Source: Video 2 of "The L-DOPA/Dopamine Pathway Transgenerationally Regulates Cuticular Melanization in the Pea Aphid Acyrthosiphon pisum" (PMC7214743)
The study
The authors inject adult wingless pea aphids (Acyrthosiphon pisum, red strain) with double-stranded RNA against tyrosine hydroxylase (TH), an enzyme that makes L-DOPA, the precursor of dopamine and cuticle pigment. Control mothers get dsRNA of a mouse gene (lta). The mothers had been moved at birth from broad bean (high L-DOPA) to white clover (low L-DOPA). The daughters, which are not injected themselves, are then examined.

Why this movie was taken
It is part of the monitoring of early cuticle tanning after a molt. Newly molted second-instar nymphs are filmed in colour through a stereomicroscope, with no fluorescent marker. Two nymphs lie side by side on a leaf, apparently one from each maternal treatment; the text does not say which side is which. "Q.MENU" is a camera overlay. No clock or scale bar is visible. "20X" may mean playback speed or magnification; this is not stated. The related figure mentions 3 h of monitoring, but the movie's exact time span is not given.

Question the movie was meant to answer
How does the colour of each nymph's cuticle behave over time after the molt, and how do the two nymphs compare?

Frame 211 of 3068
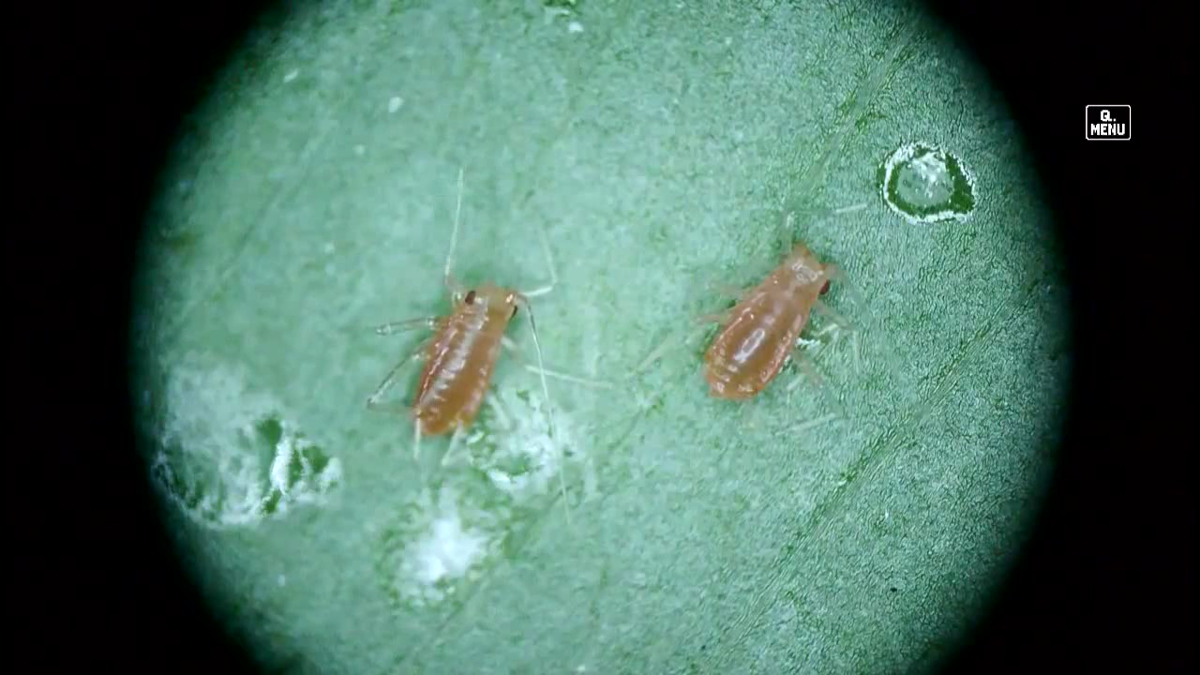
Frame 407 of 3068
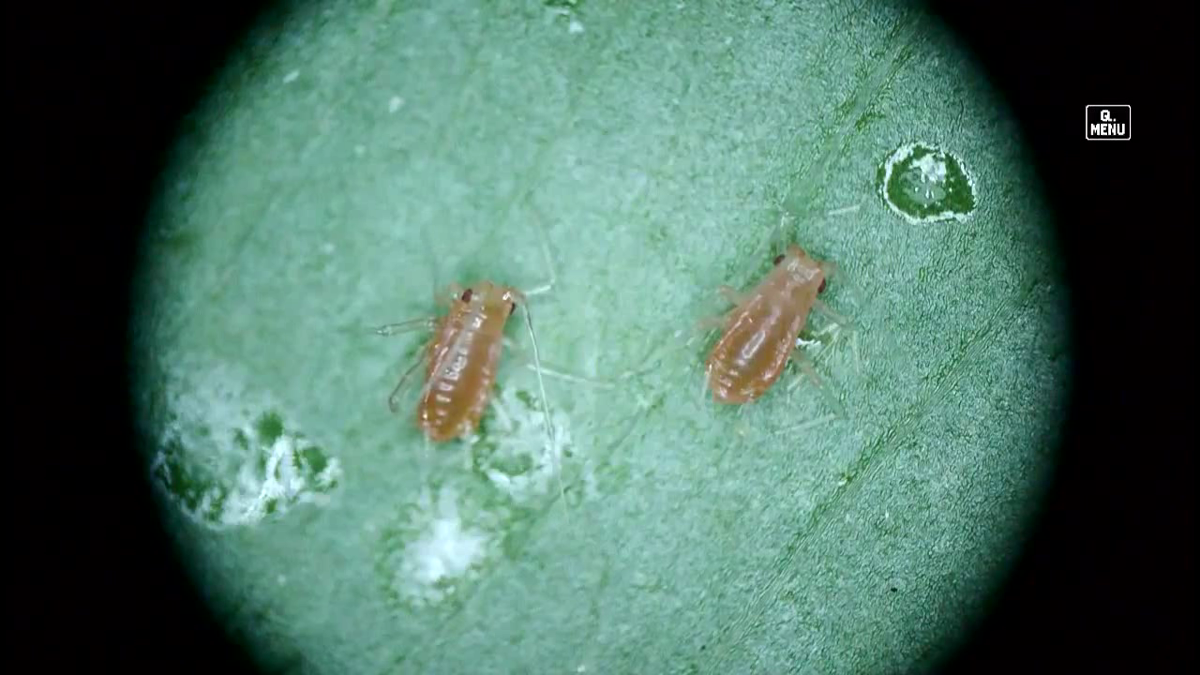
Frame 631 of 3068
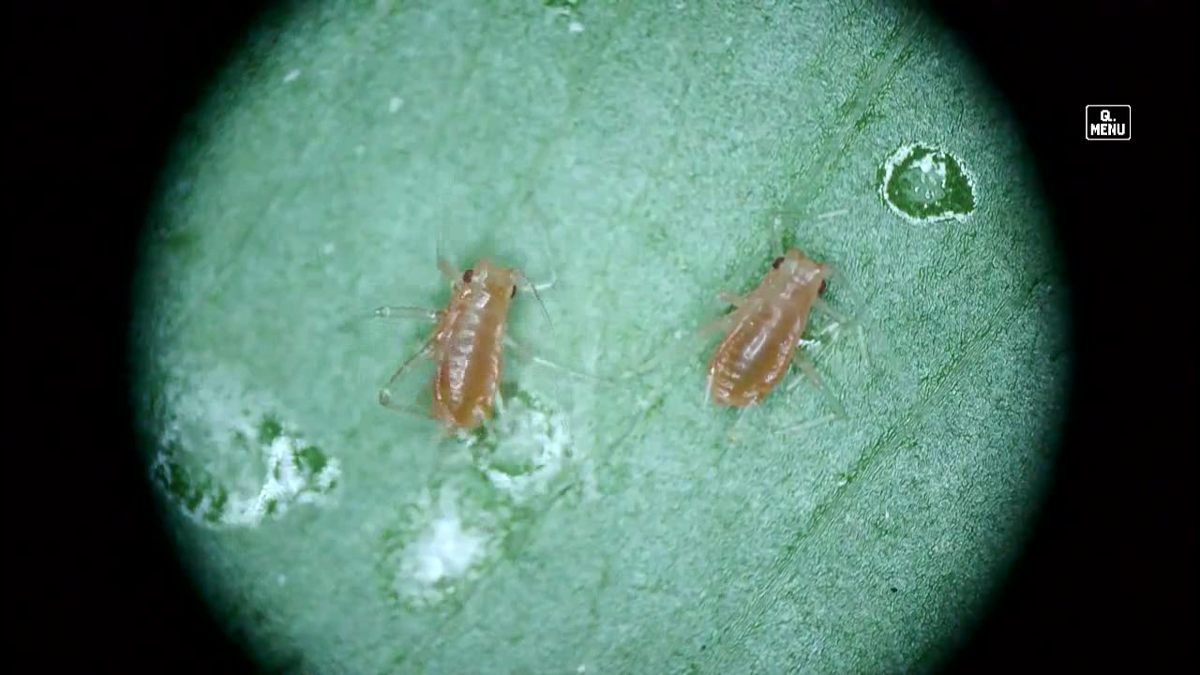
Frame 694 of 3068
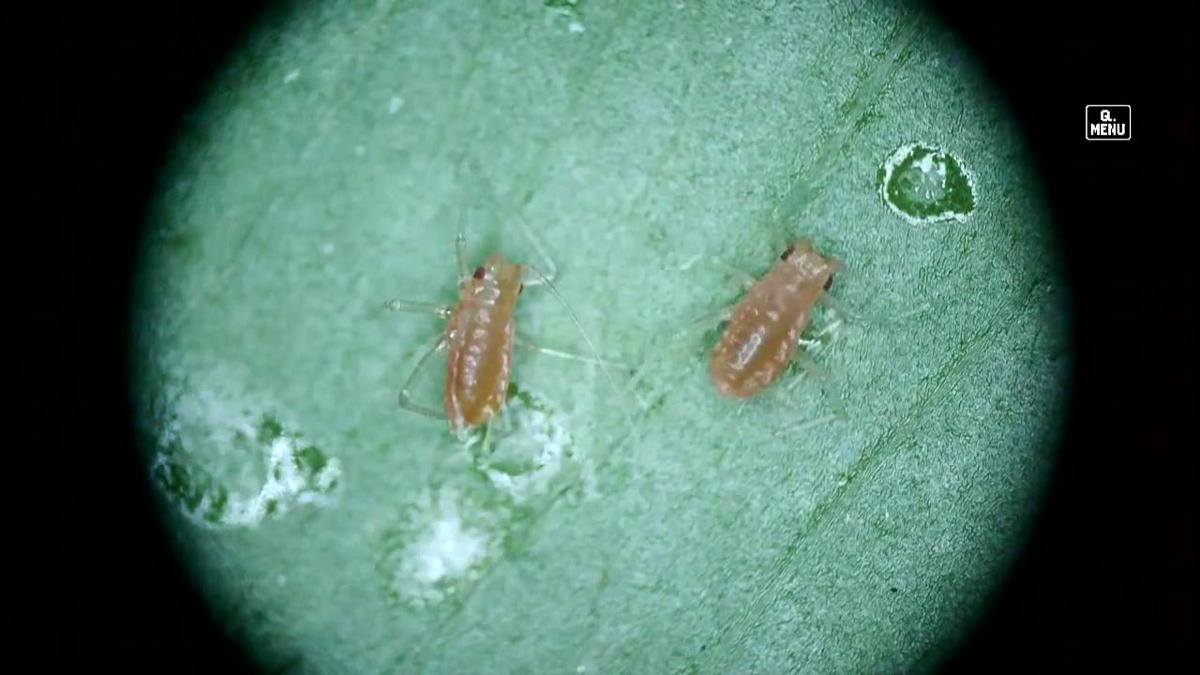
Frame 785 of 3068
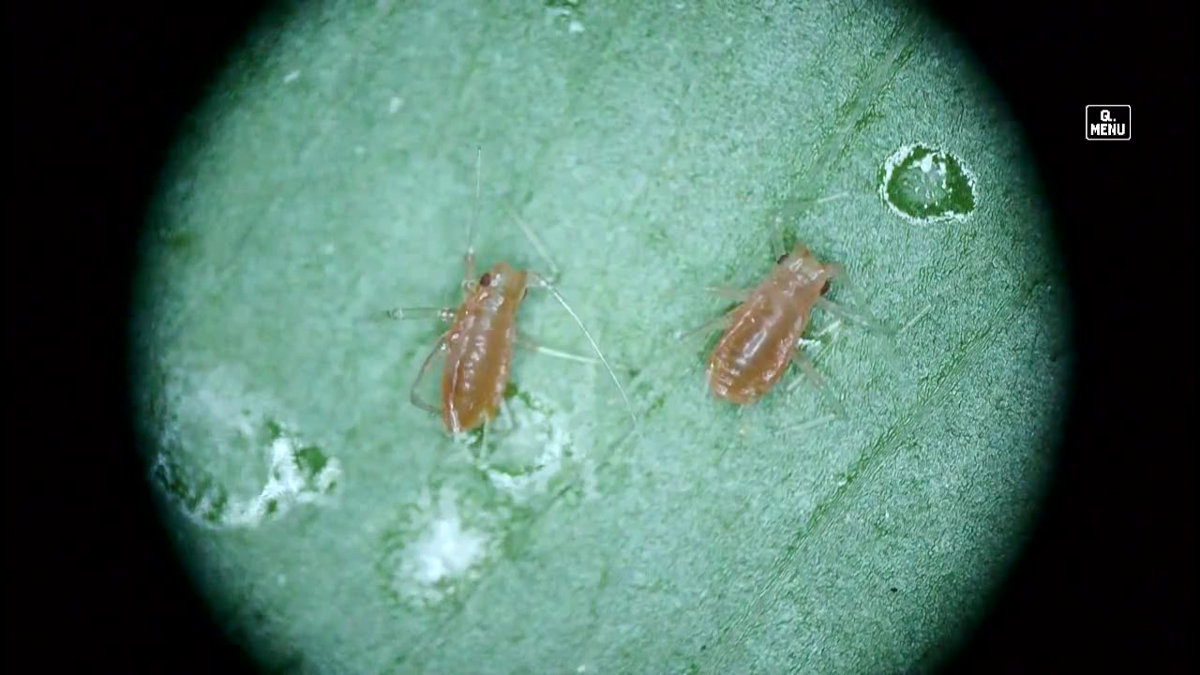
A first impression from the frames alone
One nymph tans its joints while its neighbour on the same leaf stays pale. In the frames, the left nymph's outer middle and hind knees go from glassy to dark. They stay dark after the pose changes at 1065, 2804 and 2822. The right nymph shows no matching change. Shared light and camera drift should affect both animals, so they explain the contrast poorly. From established knowledge, TH supplies the catechols for quinone tanning. A shortage inherited from a dsTH mother would fit the pale nymph. That assignment is inference, because the movie has no labels, and an earlier or later molt could look the same.

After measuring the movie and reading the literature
Control nymph darkens, dsTH daughter stays pale
After a molt, one aphid's leg joints visibly darken while its neighbour, which the paper's figure identifies as the daughter of a mother treated against a pigment enzyme, stays much paler, and this is what the authors already published from what appears to be the same pair.

What cannot be tested here comes first: no molt times are given for the filmed animals, only one second-instar pair exists, and measurement of the labelled first-instar movie did not confirm the contrast.

After molting, an aphid's pale cuticle hardens and darkens over hours. The one left nymph does this in view. Its hind and mid knees are glassy at frame 211 and grey-black later, and antennal joints follow. While it sits nearly still, both measurable knees darken: 0.69 to 0.54 and 0.62 to 0.54 of their surroundings, with a nearby leaf patch flat at 0.90. Drift is at most a pixel and the leaf does not dim.

The one right nymph shows no comparable change, but it is not perfectly flat. Two of four leg windows fall somewhat (0.880 to 0.855, and 0.843 to 0.768 where the leg moved over coarse leaf), and several legs are blurred. Its two cornicles are sharp and neither tip darkens; on the left nymph both look dark late, though only one of two confirms when measured. The observation stands for this pair.

The sides can be identified. Figure 3C labels ds-lta left and ds-TH right, with the same leaf marks and matching postures by eye, and arrowheads on dark left and pale right legs at 180 minutes. Its 60-minute panel resembles the last movie frame, so the movie may end near one hour (inference). Thus the movie alone cannot separate a slow nymph from one that never tans; the 180-minute panel favours a lasting deficit. The paper says molts were simultaneous, and abnormal daughters were common with ds-TH and rare with ds-lta.

Video 1 shows the same contrast by eye, and its authors circle it. In the only still interval the control's legs were already dark and barely changed, and one dsTH window fell more. I count it as a visual repeat, not a measured one.

The mechanism is inference and the proposed one is weak. Daughters' TH transcript, L-DOPA and dopamine did not differ significantly, and the authors saw no transgenerational RNAi. Thinner cuticle and patchier TH stain suggest a broader maternal cuticle defect, but qRT-PCR supports only two of seven genes, and none of this was measured in these nymphs.

The source paper, the nearest one opened, already reports and figures this result. Lygus with TH knocked down kept normal leg and antenna colour. New here is only a two-knee time course in one control nymph.

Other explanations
1. Later molt of the right nymph: about 10%. For: no molt record shown, and the movie may cover only roughly 15 to 60 min (posture match, inference), so the right nymph could be late within it. Against: stated simultaneous molting; right legs pale at 180 min in Figure 3C.
2. Individual variation unrelated to treatment: about 7%. Against: abnormal ds-lta daughters are about 1% or fewer. For: n = 1 pair.
3. Focus, lighting or drift: about 3% for the left darkening. Focus does limit the claim about right legs; both right cornicles are sharp and stay white.
4. Mechanism, inherited TH silencing with catechol shortage in the daughter: about 15%; evidence against in checks.
5. Mechanism, maternally set general cuticle defect: about 60%. Figure 5 shows thinner cuticle and patchier TH stain in third-instar ds-TH nymphs. Against: only 2 of 7 genes tested by qRT-PCR differed significantly, and none of this was measured in the filmed animals.
Items 4-5 are about mechanism, 1-3 about the contrast; all percentages are judgements.

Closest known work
Nearest: PMC7214743 (opened, source): same contrast, apparently the same animals. Left as new: only a pixel time course of two knees in one control nymph.
PMC9698757 (opened, passages): pale (TH) RNAi in Lygus lightens abdomen and thorax, without notable effect on legs or antennae; direct injection, adults, another bug.
PMC5046115 (opened, passages): parental RNAi of phenylalanine hydroxylase in pea aphid gives defective nymphs with tyrosine deficiency; same species and maternal route, different gene and no tanning time course.
Search listing only, not opened: PMC4945905 (TH and pupal tanning, Anopheles), PMC7761266 (th in stink bug), PMC4804291 (L-DOPA sequestration in pea aphid).

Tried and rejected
Broad leg windows: confounded by a moving leaf deposit and leaf texture. Darkest-pixel score at the left cornicle tip: no trend; the percentile score works at one tip and fails at the other. Video 1 quantification: did not confirm the by-eye repeat. Lighting, drift and repeated frames as causes: rejected. Right-foreleg darkening: unresolved, pose and texture. The earlier draft's claim that the right nymph lacks the whole sequence is withdrawn.

